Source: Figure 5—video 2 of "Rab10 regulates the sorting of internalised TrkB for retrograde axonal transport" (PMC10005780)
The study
The authors use cultured hippocampal neurons from mouse embryos to ask what the small GTPase Rab10 does in the axonal trafficking of receptors for brain-derived neurotrophic factor (BDNF), and whether BDNF affects organelles carrying Rab10.

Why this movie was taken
It is a close-up example from the live imaging of Rab10 organelles in axons. Neurons in mass culture were transfected with EGFP-Rab10 (wild type), depleted of BDNF for 60 min, then given 50 ng/mL BDNF; this recording is from 10 min after BDNF addition. There is one fluorescence channel, EGFP-Rab10, shown as colour-coded intensity (in the frames, dark blue looks dimmer and green to yellow brighter). It is a single view, opening with a text card. A green arrowhead marks one Rab10-positive organelle on the left and a red arrowhead marks another in the centre. Methods give confocal imaging at 1 frame/s, about 0.1 µm per pixel, at 37°C. The caption says dimensions and speed are indicated in the video; their values are not known here, and the cell body's side is not stated for this movie.

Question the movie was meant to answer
How do the two marked organelles behave over time, and does the behaviour of either depend on the other?

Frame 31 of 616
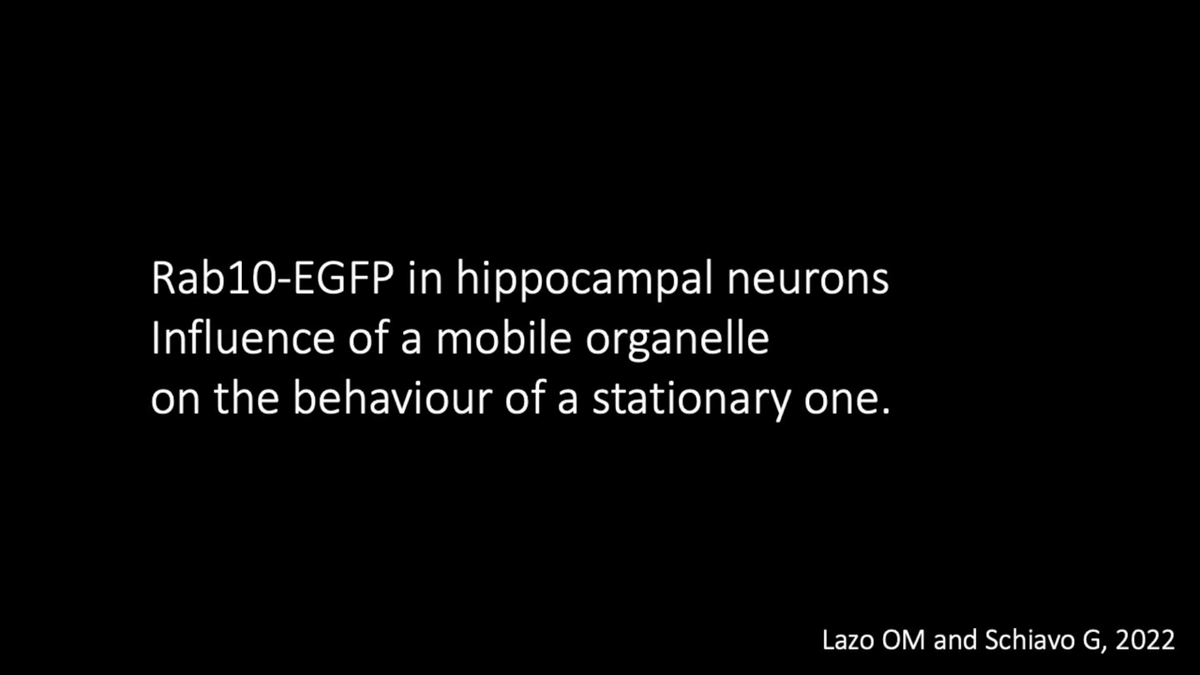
Hippocampal axons move membrane organelles along microtubules that lie with their plus ends pointing away from the cell body, so kinesins carry cargo outward and dynein carries it back. Rab10 is a small GTPase that, when GTP-bound, sits on organelle membranes and recruits effectors, including motor adaptors. EGFP-Rab10 therefore marks organelles carrying the protein, but it does not show which motor is engaged, whether TrkB (the BDNF receptor) is aboard, or how much of the Rab10 is active. In other work on neurons, BDNF-bound TrkB is internalised into signalling endosomes that dynein hauls to the soma. Here the neurons were starved of BDNF and then resupplied for 10 minutes, so Rab10 organelles may be responding to renewed signalling.

Axonal organelles often pause, probably because they are tethered, lack engaged motors, or carry opposing motors in balance. A passing organelle might release a paused one by contact, fusion or motor exchange, though chance timing could look the same.

No axon is visible yet: the opening card only announces a mobile organelle's influence on a stationary one. That is the authors' interpretation, so the organelles' starting state remains unknown, and the sequence of approach, contact and departure must test it.

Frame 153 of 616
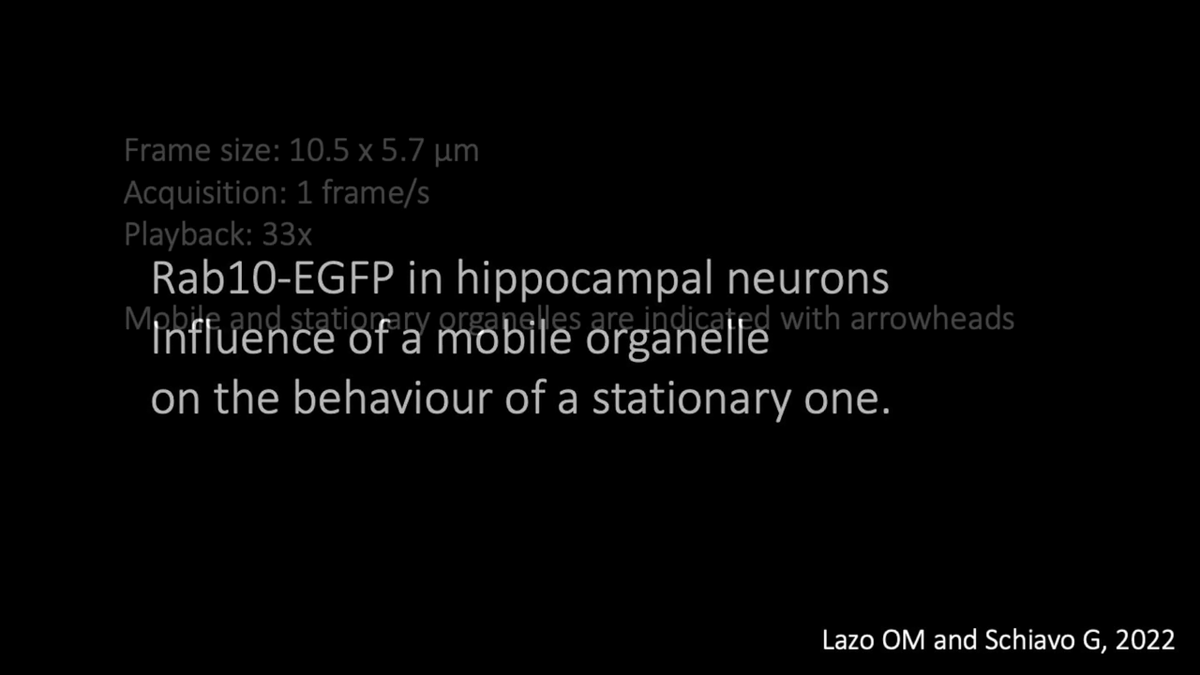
The axon is still not in view, so the Rab10 organelles' behaviour remains unknown, but the incoming card sets the scale on which their motors must be judged. The field spans only 10.5 × 5.7 µm, a short stretch of axon. In other neurons, dynein or kinesin cargoes run at roughly 0.5 to 2 µm/s, so an uninterrupted run would cross it in about 5 to 20 s, well under a second at 33x playback. An organelle that lingers for longer is therefore probably pausing, tethered or switching between motors.

Sampling at 1 frame/s also limits the test of influence: a fast organelle could move a micrometre between images, so a brief touch could be missed. Even when two organelles overlap, light microscopy cannot separate close passage or tethering from fusion. The card's "mobile" and "stationary" labels are the authors' classification, not yet observed behaviour.

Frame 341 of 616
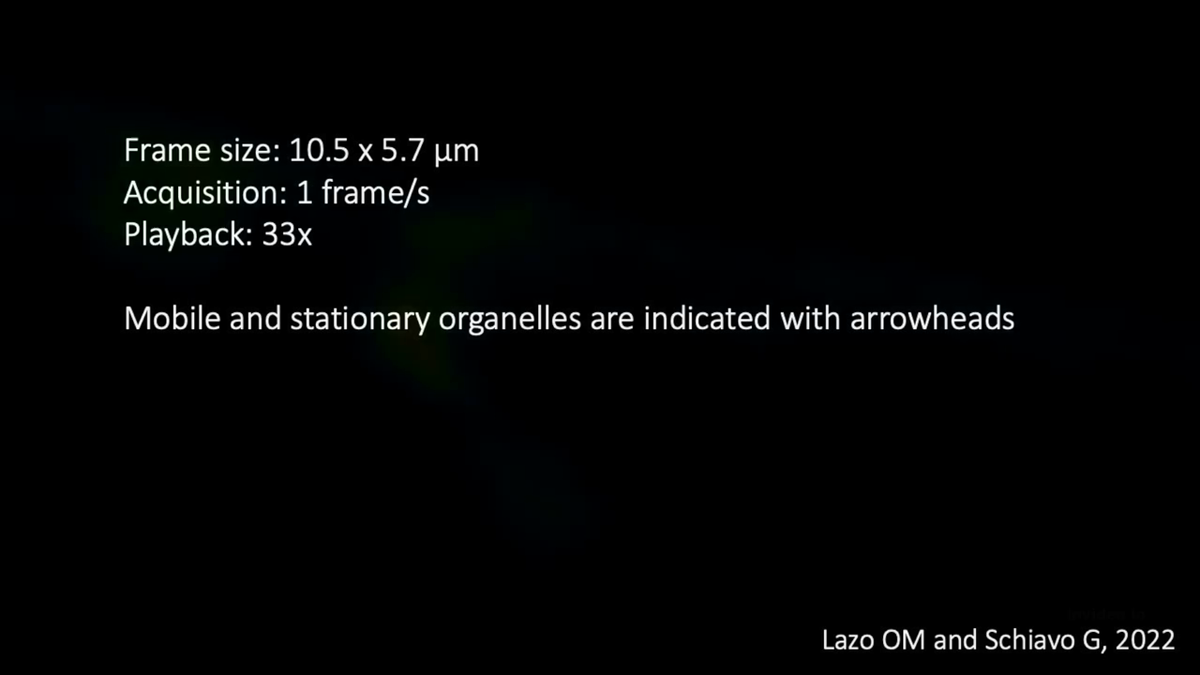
The axon is only starting to show through the fading card, and EGFP-Rab10 already looks unevenly distributed: the strongest patch is central, a weaker one lies to the left, and faint signal trails right and downward. This brightening is a video transition, so it does not report Rab10 recruitment, and no organelle can yet be said to move or pause.

The central patch spans roughly 1.5 µm and seems to have two lobes. That is large for one small endosome, so it probably holds an elongated carrier or several organelles close together.

The downward arm hints that the axon branches here or that another neurite crosses it, so my earlier picture of a simple stretch of axon may be wrong. In other neurons, organelles often pause where microtubule tracks split or cross. If that holds here, local track geometry could detain an organelle, and could also explain its release without any influence from a neighbour.

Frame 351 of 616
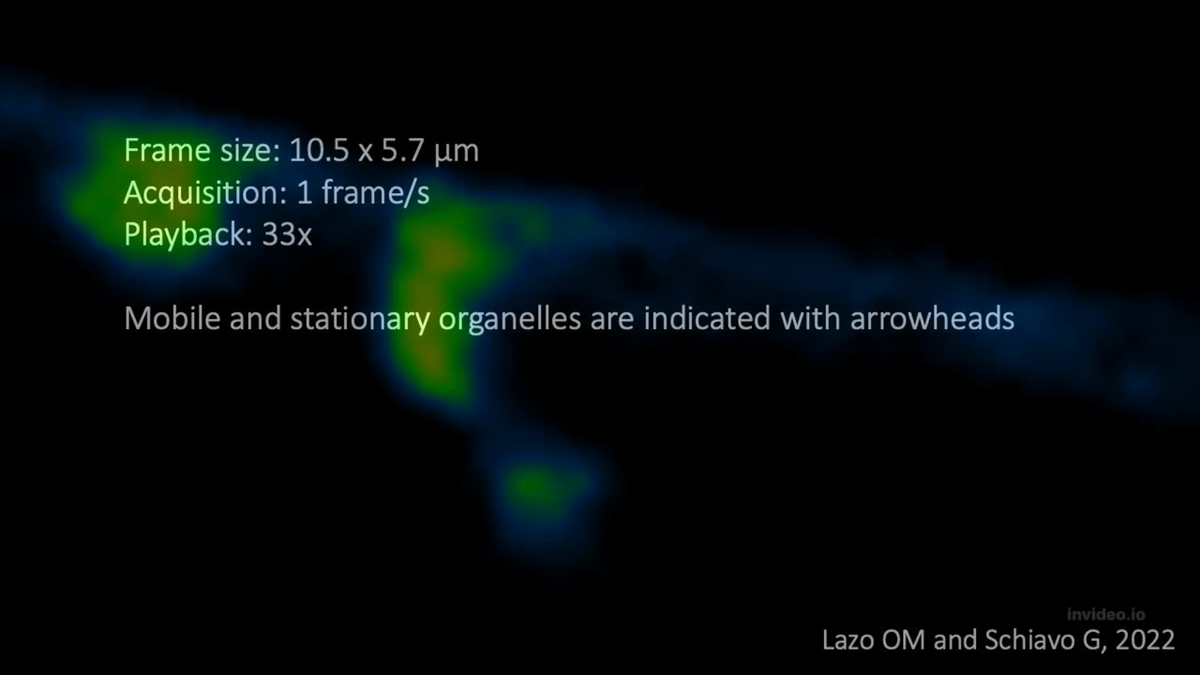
The axon holds Rab10 in two large accumulations, one on the left of the shaft and one at the base of a short side projection. Over roughly 10 s, if each video frame is about one acquired image, neither leaves its place. Motors able to cross the field in that time are therefore not driving a sustained run of either. The central signal does rearrange: its lower lobe dominates at first, then both lobes become similarly strong and merge into a continuous curved band. The fade-in alone should not change that balance, so membrane or small carriers may be shifting locally, although focus changes could contribute.

The side arm now looks like a short branch or filopodium, ending about 3 µm from the shaft in a small Rab10-positive swelling that changes outline, so a crossing neurite is less likely. The left accumulation is also not clearly weaker, as I had suggested. Both accumulations may partly reflect thicker axon holding more cytosolic EGFP-Rab10. No contact is visible, so influence remains untested.

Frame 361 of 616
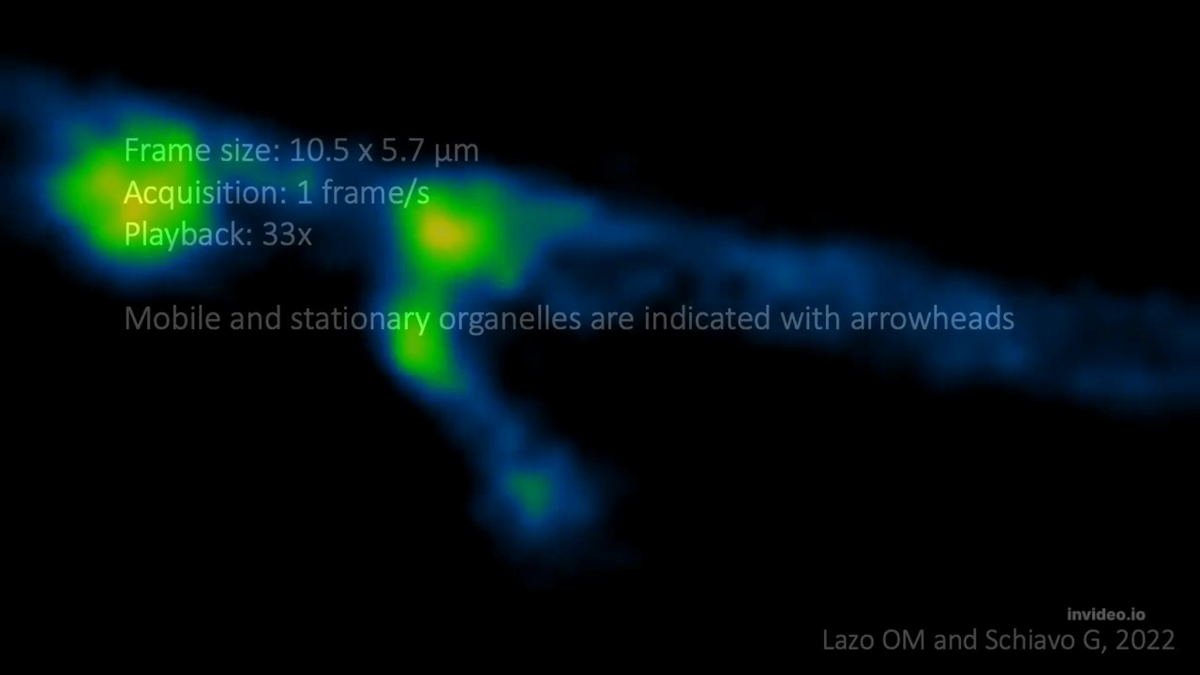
The axon's central Rab10 accumulation now separates into two bodies about 1 µm apart, one where the side branch meets the shaft and one just inside the branch. A narrow, dimmer neck joins them, replacing the continuous band. Both stay near where they were, so this looks like local rearrangement rather than a motor-driven departure. Two neighbouring organelles drawing slightly apart, or one elongated carrier thinning in the middle, would both give this picture; fission cannot be claimed while the neck remains.

The upper body is now the stronger of the two, while the swelling at the branch tip holds relatively less Rab10 even as the image brightens, and faint signal fills the stalk. Carriers or cytosolic Rab10 may be redistributing, but a focus change could do the same.

The left accumulation shifts its internal peak and edges away from the branch, its centre moving roughly 0.15 µm in about 11 s. That is small beside its own length of more than 1 µm, so it could be jostling of a cluster or the start of a slow withdrawal. Nothing has travelled between the accumulations.

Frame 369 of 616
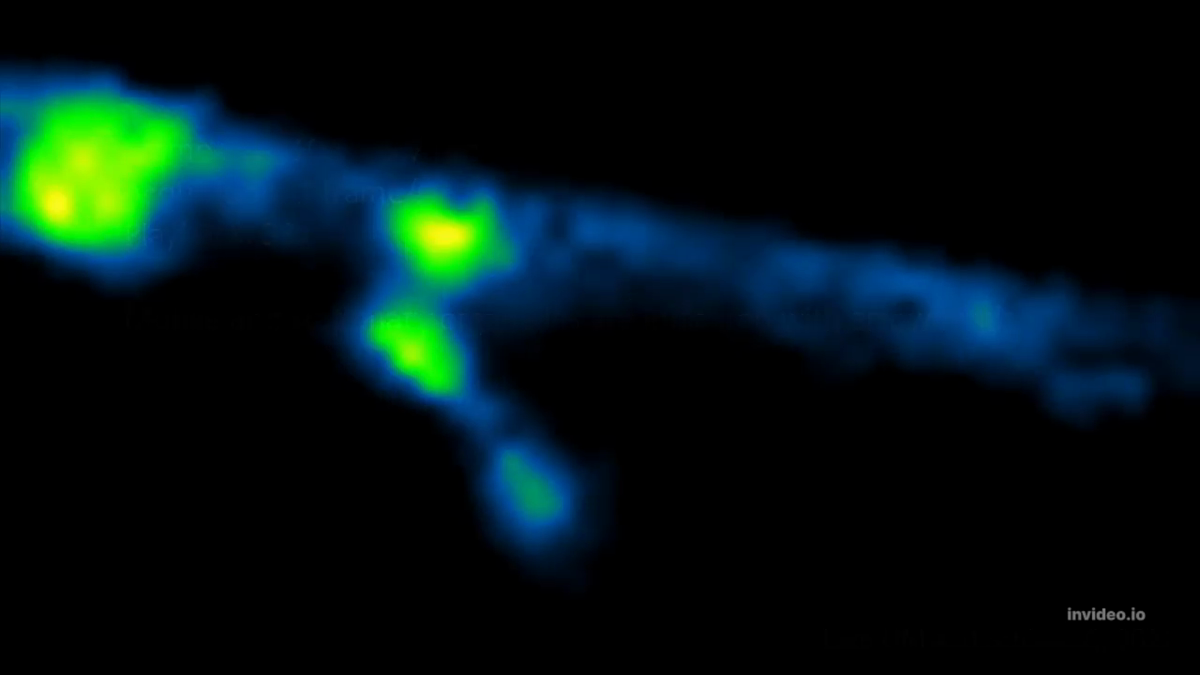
The axon's two central Rab10 bodies are now almost resolved as separate structures: the neck between them has fallen to shaft-like signal while both bodies stay strong, so the fade-in cannot explain it. Their centres remain about 1 µm apart, so the connecting membrane probably thinned or small carriers left the gap, without the bodies being pulled apart. Fission is possible, but two neighbouring organelles becoming better resolved fits equally well. The upper body has also lost its shoulder along the shaft.

The left accumulation now clearly withdraws from the branch: its centre moves about 0.45 µm in some 9 s, roughly 0.05 µm/s, bringing the total retreat since it came into view to about 0.7 µm. The upper central body holds position, so this is movement along the axon and not drift of the whole neurite. The steady direction points to slow, motor-driven transport or a pull on a tethered cargo more than to random jostling, though the pace is far below an ordinary motor run. Several internal peaks support a cluster of organelles or a lobed one. No Rab10 organelle has bridged the shaft to touch the central pair, so influence remains untested.

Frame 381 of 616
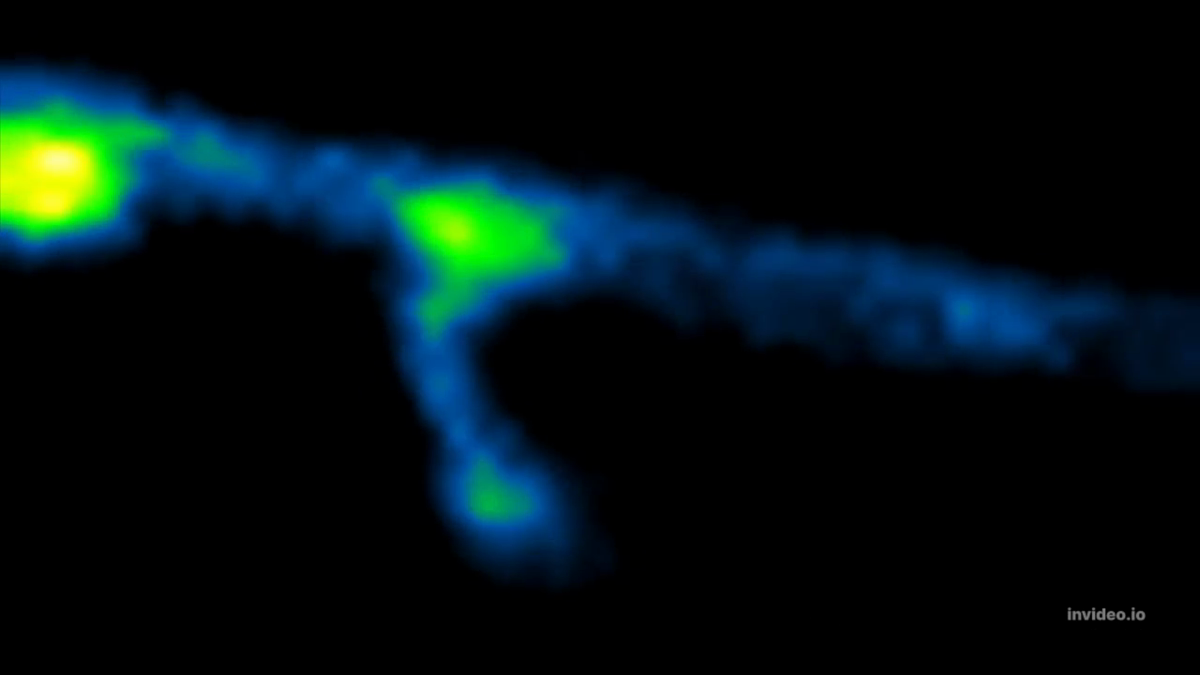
The axon draws its branch-held Rab10 back toward the shaft. The neck between the two central bodies refills, the lower body stretches into a narrow column along the stalk, and within the last image or two it disappears, leaving only a short spur below the junction. Meanwhile the shaft body broadens by about 0.4 µm on the side away from the left accumulation. A minus-end motor such as dynein might pull a carrier out of the branch, if the branch microtubules point outward, but recoil of a stretched tubule, dispersal or loss of focus could also empty the stalk. The refilled neck weakens my suggestion of fission, though merged signal does not prove fusion.

The branch itself straightens as its tip swings about 0.3 µm, so some of the organelle displacement may come from the neurite moving.

The left accumulation creeps farther away and is now cut by the field edge. The central pair therefore rearranges without visible contact from it, which shows that local remodelling needs no such contact.

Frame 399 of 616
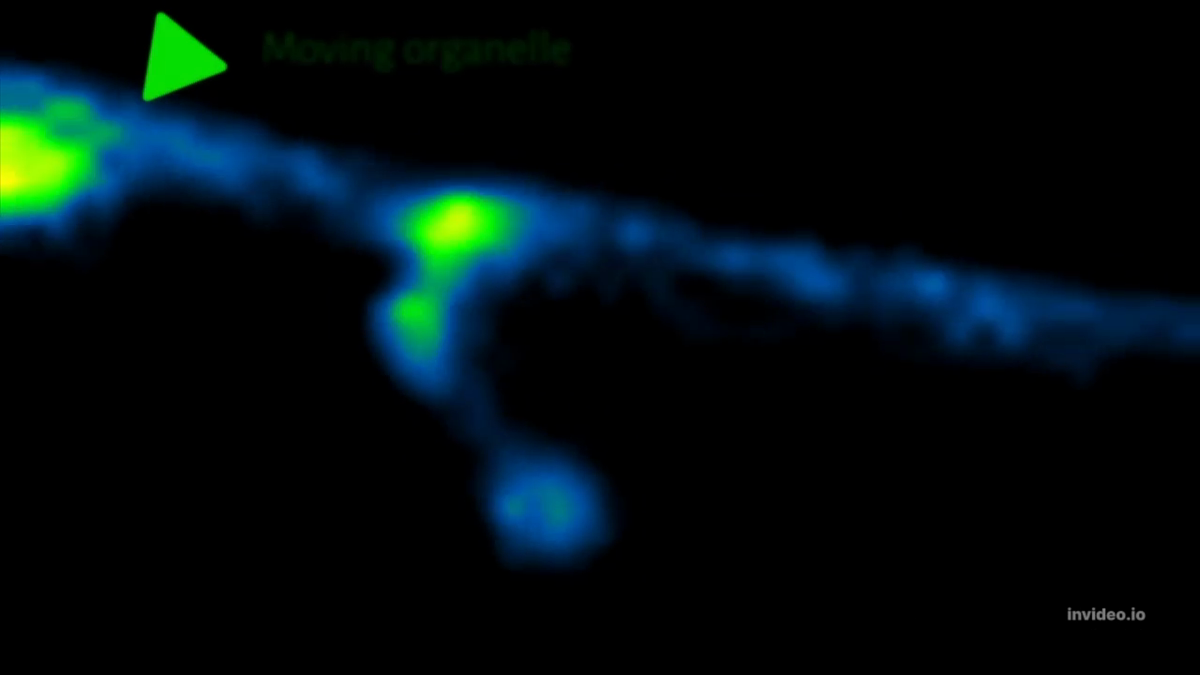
The axon's branch regains the Rab10 body that had vanished, so my earlier reading of cargo drawn back into the shaft was probably too strong. The stalk stays empty of it for roughly 11 s and curves into a hook, then a faint mid-stalk spot becomes an intense column clearly separate from the shaft body. The shaft's apparent width hardly changes while the body vanishes and returns, so a general focus shift is an unlikely cause, although the branch alone could tilt. The body might have been refilled from the shaft, or from the tip, whose signal weakens as the stalk brightens. An elongated carrier or flexible tubule shuttling along the branch would also fit.

At the very end a neck seems to join the two bodies and the stalk beyond looks nearly empty, with a rounded tip. The whole axon also blurs and then sharpens between these last images, a focus change, so neither the neck nor the emptied stalk should be read as membrane remodelling.

The authors' arrowhead now assigns "moving organelle" to the left accumulation or the shaft beside it. That accumulation slips about 0.3 µm farther out of the field, away from the junction, and nothing from it visibly reaches the central pair. The pair's remodelling therefore still precedes any contact.

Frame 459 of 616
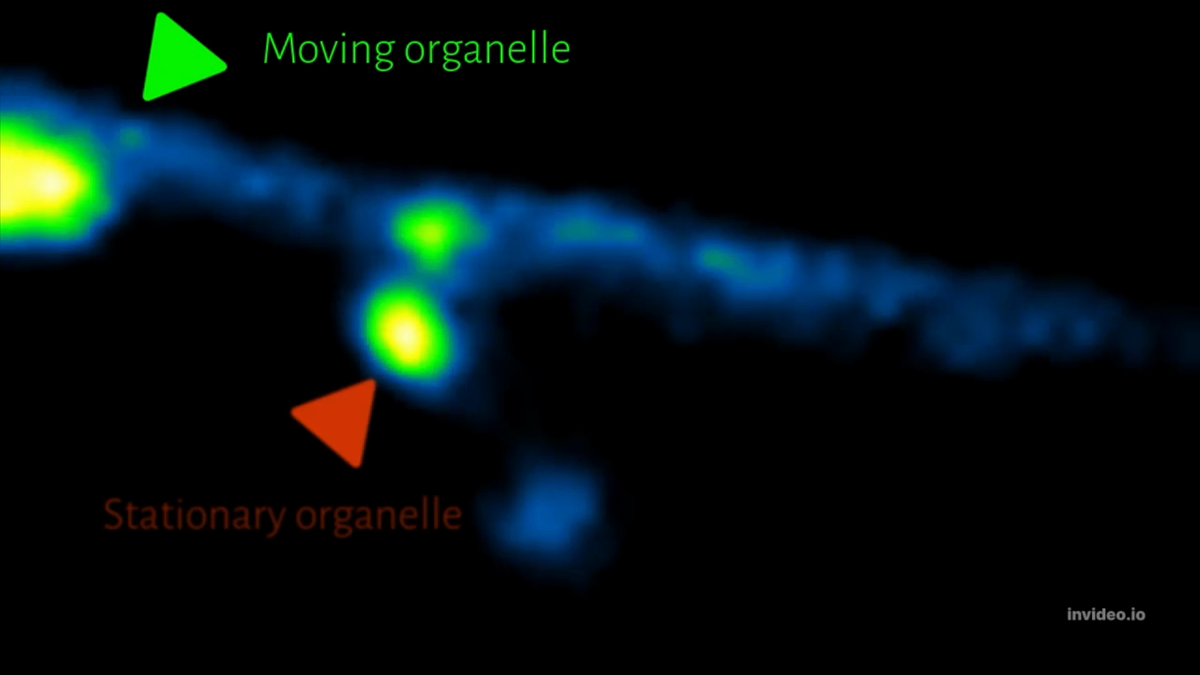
The branch concentrates Rab10 into one compact body just below the junction. The shaft body first spreads along the axon, away from the left accumulation, while the branch body dims to a small spot. The balance then reverses over roughly 25 s: the branch body refills, rounds up and becomes the stronger of the two, as the shaft body loses about half its displayed signal. This fits membrane or small carriers moving between them, or an elongated organelle shifting into the branch. The branch gains more than the shaft loses on this intensity scale, so the shaft need not be the only source; the branch tip also fades and may supply some Rab10, and tilt through focus could contribute.

The authors' new arrowhead marks this branch body as "stationary". Its position does hold, with its centre still about 0.9 µm from the shaft body, but its content clearly does not. Faint streaks in the shaft beyond the junction may be small carriers leaving.

The left accumulation has stopped withdrawing and now hovers at the field edge, its leading edge moving back and forth over some 0.4 µm and gaining in the last images. Opposed motors or loose tethering could hold it there. It still makes no visible contact with the branch body.

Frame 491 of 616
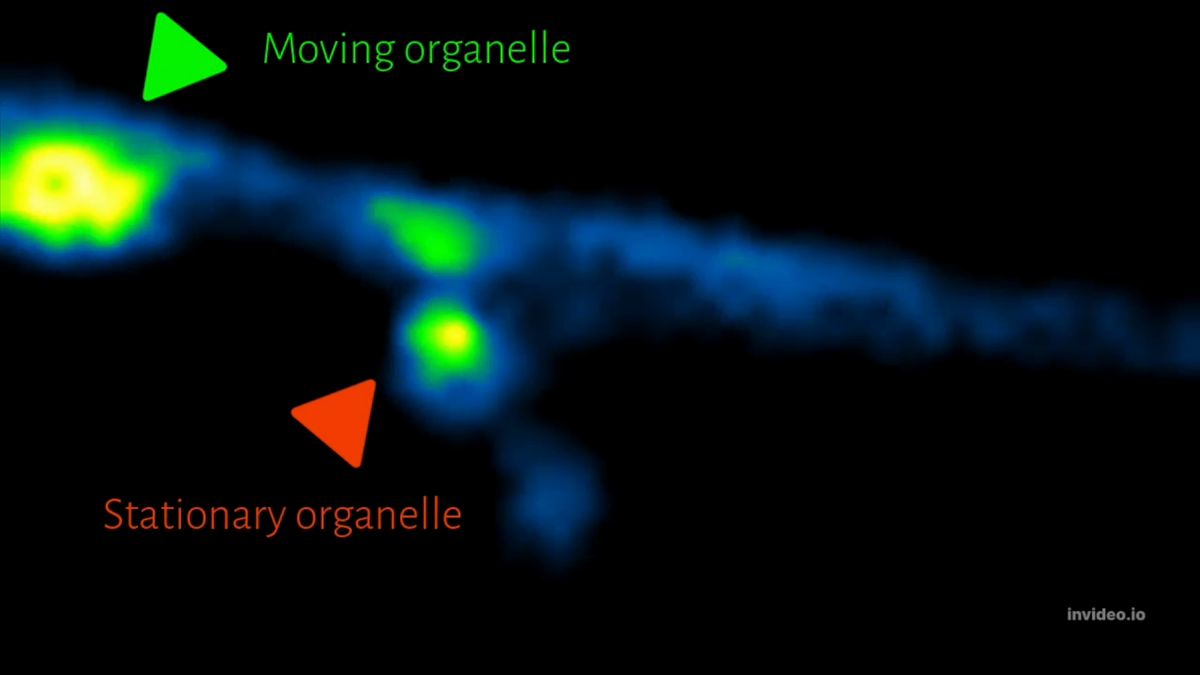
The axon keeps the two marked organelles apart while the Rab10 balance in the branch reverses again. The neck to the shaft body first refills and the branch body dims, then the shaft body broadens and regains intensity. By the end the neck has thinned and the branch body has recovered a bright peak. Repeated swings with no departure favour local exchange or tilting through focus over a committed motor run.

The branch body also drifts about 0.35 µm sideways, across the branch rather than along it, so the neurite is probably bending and carrying it. Faint signal briefly fills the stalk to the tip, perhaps small carriers or cytosolic Rab10.

The left accumulation sends a brief extension along the shaft, retracts it, then advances roughly 0.5 µm toward the junction, its several peaks fitting a cluster or a lobed organelle. This could begin a motor-driven run, but it resembles earlier back-and-forth shifts. About 1.5 µm of dim shaft still separates it from the central pair, so contact cannot explain their remodelling.

